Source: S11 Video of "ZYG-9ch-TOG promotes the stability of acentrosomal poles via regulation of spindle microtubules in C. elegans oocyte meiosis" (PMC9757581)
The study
The authors use auxin-inducible degradation in C. elegans oocytes, whose meiotic spindles lack centrosomes, to remove the microtubule-associated protein ZYG-9 from spindles that have already formed, and ask what it does there.

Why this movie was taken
It tests ZYG-9 removal on a one-poled (monopolar) spindle, made by klp-18(RNAi). A metaphase I-arrested oocyte expressing GFP::ASPM-1 (spindle pole marker that binds microtubule minus ends), mCherry::tubulin (microtubules) and degron::GFP::ZYG-9 was dissected into medium with 100 μM auxin, which targets ZYG-9 for degradation, and filmed immediately. A separate movie shows the no-auxin control. Left: merge, tubulin magenta and GFP green. Right: GFP channel alone, in gray. The caption calls the right panel ZYG-9, but similar movies label it ASPM-1; both proteins carry GFP, so this channel can contain both. Each image is a maximum projection of 15 confocal planes 1 μm apart, every 30 s; the printed clock (min:sec) runs from 00:00 to 10:00. Scale bar 5 μm.

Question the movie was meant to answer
What happens, if anything, to the microtubules and the pole marker of a monopolar spindle during auxin treatment?

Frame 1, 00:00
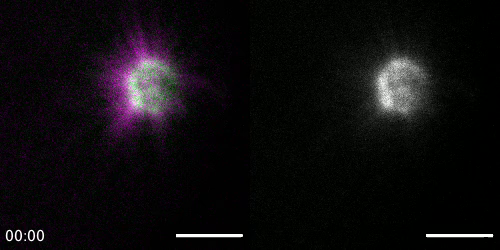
This C. elegans oocyte builds its meiotic spindle without centrosomes, so motors and microtubule-associated proteins must gather the microtubule minus ends into poles. Normally the kinesin-12 KLP-18 sorts microtubules so that minus ends are pushed outward, and two poles form. With klp-18 depleted, minus ends instead collect at one central pole and plus ends point outward, toward the chromosomes, which are unlabelled here. ZYG-9 belongs to the XMAP215/ch-TOG family, whose members promote microtubule growth, and it is enriched at acentrosomal poles. Auxin should send degron-tagged ZYG-9 to the proteasome within minutes, testing whether a single, already formed pole needs it to stay together. Because a monopole has no opposing pole, any effect cannot be blamed on forces between two poles.

At time zero the monopole is assembled and compact. The GFP-tagged pole proteins fill a rounded domain about 4 μm across, with a stronger rim along one flank, suggesting a shell or cup of clustered minus ends rather than a point. Tubulin overlaps this domain and fans outward as an aster, densest beside the bright flank. ASPM-1 and ZYG-9 probably both contribute to the GFP, so later dimming alone could reflect ZYG-9 loss, whereas a change in shape would say more about the pole.

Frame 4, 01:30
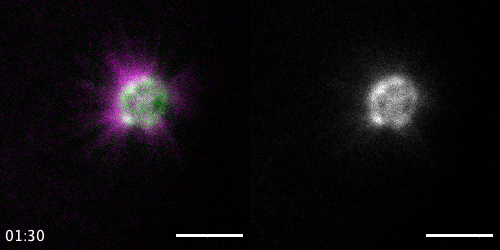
The single pole is still holding together 90 seconds into auxin. Its minus-end proteins occupy one rounded domain of nearly unchanged diameter, and microtubules still radiate from it, so the links that cluster minus ends remain largely intact. Within the domain, the pole proteins have become less evenly arranged: the continuous bright band along one flank has broken into patches, leaving one strong focus beside a small gap in the rim that was already faintly present at the start. This could be early loosening of the minus-end shell, but a slight turn of the spindle would also redistribute the bright regions in a projection. The whole monopole has shifted by more than a micrometre, and the densest tubulin has moved partway around the pole, which fits such a turn.

The GFP shows no clear overall loss. ZYG-9 may therefore have only begun to be degraded, or ASPM-1 may be masking its decline.

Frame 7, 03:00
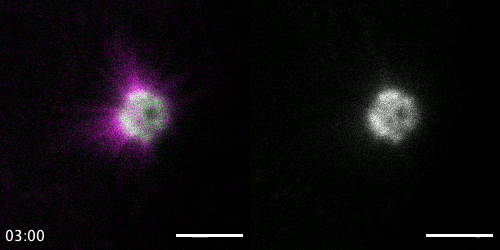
The microtubules around the monopole have begun to lose their GFP by three minutes into auxin, while the pole itself keeps its own. Along the aster, GFP has fallen by roughly 30% since 1:30 although tubulin there is unchanged; at the pole GFP is level. Bleaching should dim both places alike, so this is probably ZYG-9 leaving or being degraded on the microtubules first, with ASPM-1 supplying most of the steady pole signal.

The minus ends still sit in one compact cluster just under 4 μm across, with no fragment leaving it. The bright focus at the rim has spread into a more even band and the neighbouring gap is shallower, so that patchiness looks less like the start of pole breakup than my last note allowed.

A dim spot low in both pole proteins and tubulin now lies inside the domain, on the side away from the microtubule-rich flank. A tubulin-poor patch was already at that flank at 1:30 and has moved slightly inward, so it could be a thin place in the minus-end shell or its open side turning into view.

The aster concentrates in two broad tufts, while microtubules opposite have thinned. Losing ZYG-9's growth-promoting activity could contribute, but rotation could too.

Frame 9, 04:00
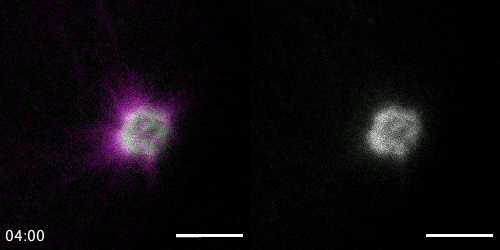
The monopole still keeps its minus ends in a single cluster at four minutes, about 3.7 μm across, with no fragment separated. The low region inside it stays where it was, off-centre on the side away from the densest microtubules, but it has become broader and shallower, leaving the pole proteins as an uneven ring. Its constant position fits one persistent thin place or opening in the minus-end cluster, seen at a changing angle or partly filling in.

The aster is arranged much as before. The long tuft has shortened and broadened and a small third tuft has appeared beside it, but the two main tufts keep their bearings and the sparse flank is still nearly bare. Bundles may be shortening as ZYG-9 is lost, although tilting could produce the same view. A few faint fibres still extend far from the pole, so long microtubules have not disappeared.

The pole's GFP is about 13% dimmer than at three minutes, but tubulin there has fallen almost as much, so a change in depth explains most of this dip. GFP along the aster has dropped by about a third, more than the tubulin beside it, which continues the earlier loss expected of ZYG-9 on microtubules.

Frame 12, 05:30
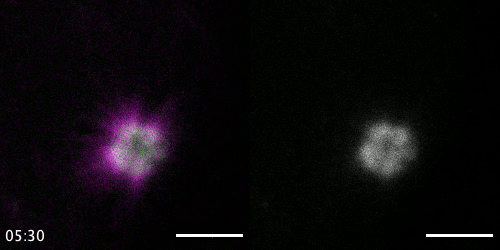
The monopole remains one cluster at five and a half minutes, but its minus ends now look grouped into about four lobes around a dim centre. A dim region has persisted for the whole interval and now lies near the middle, which favours a hollow or cup-like arrangement over a momentary tilt. Each lobe sits at the base of a tubulin tuft, on nearly the same bearing, so a lobe is probably the gathered minus ends of one microtubule bundle. The domain has barely widened, its outline is no more broken than before and no lobe has detached, so nothing yet shows the links between bundles loosening.

The pole's GFP is now more clearly dimmer, down about 17% since 4:00 while tubulin there fell about 5%. ZYG-9 degradation would do this, with ASPM-1 supplying much of what remains, but GFP bleaching is not excluded for the pole alone. Short tufts surround more of the pole, though one flank is still nearly bare, and the faint long fibres are no longer evident, consistent with reduced microtubule growth or with drift out of the imaged volume.

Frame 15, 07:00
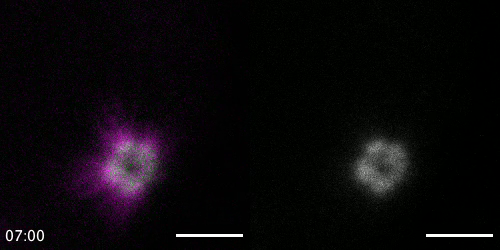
The monopole's minus ends have stayed together for seven minutes, but they now form a clear ring rather than a filled domain. The dim centre deepened between 6:00 and 6:30 and then held; it is low in both pole proteins and tubulin, so microtubules themselves are probably sparse there and loss of GFP-tagged ZYG-9 alone would not explain it. A closed shell would put signal over the centre in this projection, so an open cup or ring seen end-on fits better than the hollow shell I proposed. The ring is still just under 4 μm across, with its four lobes joined, so the hollowing comes without expansion or fragmentation.

The aster keeps its arrangement. Its tufts stand on nearly the same bearings as at 5:30, each still rooted at a lobe, and the opposite flank remains nearly bare. Their reach has hardly changed, which gives no support to steady shortening. Bundles that hold their places this long suggest minus ends remain firmly grouped within the pole.

Pole GFP continues to fade relative to tubulin, by about 20% against 12% since 5:30. This is consistent with ZYG-9 degradation, though bleaching remains possible.

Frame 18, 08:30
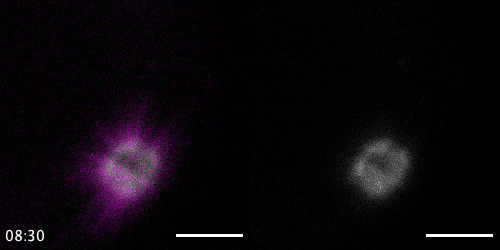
The monopole still holds its minus ends in one cluster after eight and a half minutes, and the ring of pole proteins has become more continuous instead of breaking into pieces. One lobe briefly sharpened into a bright focus at 7:30, then blended back. The four lobes are fainter but remain, most at the base of a tubulin tuft, and most lobes and tufts have shifted around the pole by a similar 10 to 30 degrees in the same direction. That shared shift fits the whole monopole slowly turning, with bundles staying rooted in place, better than minus ends exchanging positions.

The dim centre persists but changes shape and position, now elongated and slightly off-centre, so the opening is being remodelled or turned. The ring is slightly wider, about 4.1 μm against 3.9 μm, which could be mild loosening, a changed view or the flatter signal.

Microtubules are spread somewhat more evenly around the pole as the tufts become less distinct, and a little more tubulin shows on the nearly bare flank, which is still the sparsest. They therefore still extend outward without net loss. GFP at the pole is about 9% dimmer while tubulin barely changed, again compatible with ZYG-9 loss or bleaching.

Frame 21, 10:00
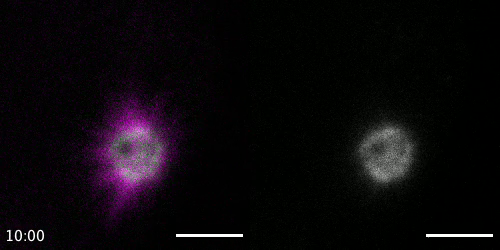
The single pole stays together to the end of the ten minutes, and its minus ends fill most of the domain. The broad dim centre shrank after 9:00 to a small round spot that moved toward one flank, deepest at 9:30 and shallower since, still low in both pole proteins and tubulin. A low region has been present since the early minutes, first near one flank, then central, now toward the opposite flank. One opening carried across the view as the pole rolls would explain this without the pole hollowing out and refilling, though remodelling is not excluded. At about 4.1 μm the domain has stopped widening, which weakens mild loosening.

The aster's four tufts have merged into two dense ones on nearly opposite sides, so it is still being rearranged or reoriented, but not lost.

Pole GFP has risen by about 18% since 8:30 and tubulin by about 11%, so much of this is probably a better depth or view; GFP along the aster stays low relative to tubulin. If ZYG-9 is largely degraded, minus-end clustering here does not need it continuously. Dynein removal, in contrast, breaks klp-18(RNAi) monopoles apart on a similar timescale (PMC8963883). The shared GFP channel still cannot confirm how complete the depletion is.

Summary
A *C. elegans* oocyte has no centrosomes, so it forms poles by gathering microtubule minus ends with motors and associated proteins. Without KLP-18, minus ends are not sorted into two poles and collect at one. At 00:00 this monopole was assembled, with its GFP-tagged pole proteins in a rounded domain just under 4 μm across and microtubules fanning outward.

During auxin treatment the pole stayed in one piece, 3.6 to 4.1 μm wide throughout. GFP was lost in two steps. Along the aster it fell early, with GFP relative to tubulin down about a third by 03:00 and about 60% by 08:30. At the pole it held until about 03:30, then fell to roughly half by 08:00 and recovered slightly, together with tubulin, by 10:00. Inside the pole a region low in both pole proteins and tubulin lay near one flank at 03:00, at the centre of a ring at 07:00 and toward the opposite flank at 10:00. From about 05:00 to 09:00 the pole showed four lobes, mostly at the bases of tubulin tufts. The monopole also travelled about 6 μm by 07:00, so some changes probably reflect turning.

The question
During ten minutes in auxin, the monopole neither fragmented nor dispersed. Comparing 00:00 with 10:00 shows this best: the pole marker remains one rounded domain of similar size, and microtubules still radiate from it. The 05:30 lobes and 07:00 ring are the strongest departures, and neither led to breakup. The aster rearranged without any clear progressive loss.

ZYG-9 loss is likely. In the paper's untreated monopole with the same markers, pole GFP rises and aster GFP stays level relative to tubulin, and bleaching alone would not strip the aster before the pole. In a companion monopole with ZYG-9 as the only GFP protein, auxin halves the signal in about two minutes and leaves under 10% by six, and that monopole also stays whole. Because ASPM-1 shares the channel here, completeness cannot be read directly. If ZYG-9 was largely removed, holding minus ends in one pole does not continuously require it, whereas dynein is required (PMC8963883). ZYG-9 removal from bipolar spindles does split poles (PMC11398696), so the monopole's resistance suggests that splitting there depends on the bipolar arrangement. One oocyte cannot exclude subtle effects.

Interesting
1. The low region crosses the pole from one flank to the other (03:00, 07:00, 10:00). It may be the mouth of a cup of minus ends, turning with the pole, or an unlabelled chromosome or organelle excluding microtubules. I am confident of the dim region, less so that it is one object. The single untreated example shows an uneven pole but no ring this clear, and was seen from another side. Unprojected z-stacks with a chromosome marker, with and without auxin, would separate these.

2. Four lobes sat at or near the bases of tubulin tufts from 05:30, and most lobes and tufts shifted around the pole together by 08:30, before merging. The pole may be made of bundle ends that stay crosslinked and keep their neighbours. Confidence is moderate, because projection can create lobes. Photoactivating tubulin in one lobe, or depleting candidate crosslinkers such as dynein, would test this.

3. GFP left the aster microtubules before it fell at the pole. ZYG-9 may form most of the GFP along the aster while ASPM-1 dominates the pole, or ZYG-9 at the pole may be lost more slowly. Confidence in the order is good, in the cause moderate. Tagging ASPM-1 and ZYG-9 in different colours would decide.

